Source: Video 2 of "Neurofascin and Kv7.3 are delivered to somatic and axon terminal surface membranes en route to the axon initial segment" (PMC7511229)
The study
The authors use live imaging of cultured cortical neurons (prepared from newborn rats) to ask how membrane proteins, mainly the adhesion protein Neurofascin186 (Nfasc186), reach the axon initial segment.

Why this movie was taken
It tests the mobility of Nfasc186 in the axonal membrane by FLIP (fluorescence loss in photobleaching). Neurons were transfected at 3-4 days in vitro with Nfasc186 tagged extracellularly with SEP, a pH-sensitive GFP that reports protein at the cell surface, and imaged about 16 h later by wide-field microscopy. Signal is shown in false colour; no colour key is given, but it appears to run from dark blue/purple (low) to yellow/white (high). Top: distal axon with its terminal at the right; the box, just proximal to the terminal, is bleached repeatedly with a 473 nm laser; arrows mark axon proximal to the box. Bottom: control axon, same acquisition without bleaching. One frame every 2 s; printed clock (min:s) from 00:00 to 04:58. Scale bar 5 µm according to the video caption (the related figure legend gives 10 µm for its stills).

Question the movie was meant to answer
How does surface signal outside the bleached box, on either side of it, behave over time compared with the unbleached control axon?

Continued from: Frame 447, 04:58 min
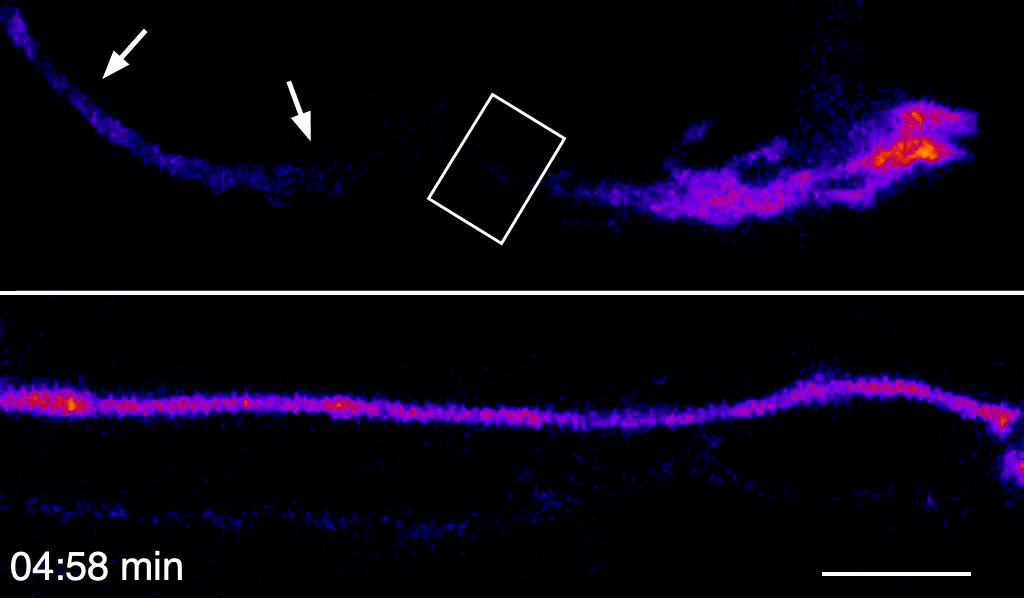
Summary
Nfasc186 behaves as a largely mobile surface protein in this distal axon. Repeated bleaching creates a sink: molecules that wander in lose fluorescence, so connected membrane darkens without being bleached directly. At 00:00 the shaft and terminal are continuously labelled. At about 00:14 the box and the swelling just proximal to it drop together by about a third, so the laser probably bleaches that swelling directly and the sink is wider than the drawn box. Beyond it, depletion spreads outward: a gradient extends back along the shaft by 00:30 and reaches the farther arrow by 01:08. By 03:02 the nearer arrow's stretch is almost at background, and loss then slows, probably as a shallow gradient and upstream resupply approach balance. The terminal loses signal more slowly: its base dims by 00:46, its main body measurably from about 01:08, and roughly half is gone by 03:02. Its signal partly recovers around 03:50–04:08, then falls again, and at 04:58 the brightest membrane remains at the tip. Throughout, the growth cone extends, folds and withdraws filopodia and veils, probably through actin turnover, so some brightness changes there reflect membrane overlap or focus. The unbleached control stays well labelled.

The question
Surface Nfasc186 falls on both sides of the box, while the control axon loses only about a tenth. Proximally, loss starts at the edge of the bleached stretch and spreads outward with a delay that grows with distance: compare 00:00, 01:08 and 02:24. By the end the displayed signal is about 5% of its start at the nearer arrow, under a third at the farther arrow, a tenth in the neck and a third in the terminal. The membrane closest to the box on the proximal side is not evidence of diffusion, because it was probably bleached directly; the shaft from the nearer arrow outward is. The movie answers the question clearly for that shaft and for the contrast with the control, but only partly for the terminal, where remodelling confounds brightness. Lateral diffusion is the best explanation, and SEP-Nfasc186 is also highly mobile on bare sensory axons (PMC8289411). One axon per condition, viewed in false colour without a key, gives no diffusion coefficient or mobile fraction.

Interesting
1. The terminal keeps signal longest, especially at its tip. A large pool behind a narrow neck could explain this, as could slower diffusion, local anchoring or continued insertion. In the same study's photoconversion movie, Nfasc186 spreads from a terminal into the shaft within minutes, even with nocodazole, so at least part of the terminal pool can leave. I am confident of the retention, not its cause. FRAP or single-particle tracking in terminal and shaft, with geometry-based modelling and a membrane marker, would separate these.

2. The terminal's summed signal rises by nearly a fifth around 03:50–04:08, as bright ridges reappear, with no rise in the control. Membrane folding back into focus is likely; exocytosis is possible, since the same study films fusion events at an axon terminal. Confidence is moderate. A second-colour membrane marker with fast volumetric imaging, plus brief acid quenching to identify surface signal, would test this.

3. Nfasc186 drains more readily here than at the initial segment. In the same study's movie of repeated bleaching there, membrane about 3 µm beyond one of the bleached boxes keeps roughly three fifths of its signal after about a minute, against under a third at a comparable distance here. Ankyrin-G anchoring at the initial segment probably accounts for this, but with one axon each confidence is low to moderate. The same bleach in both regions, with and without ankyrin-G binding, would test it.

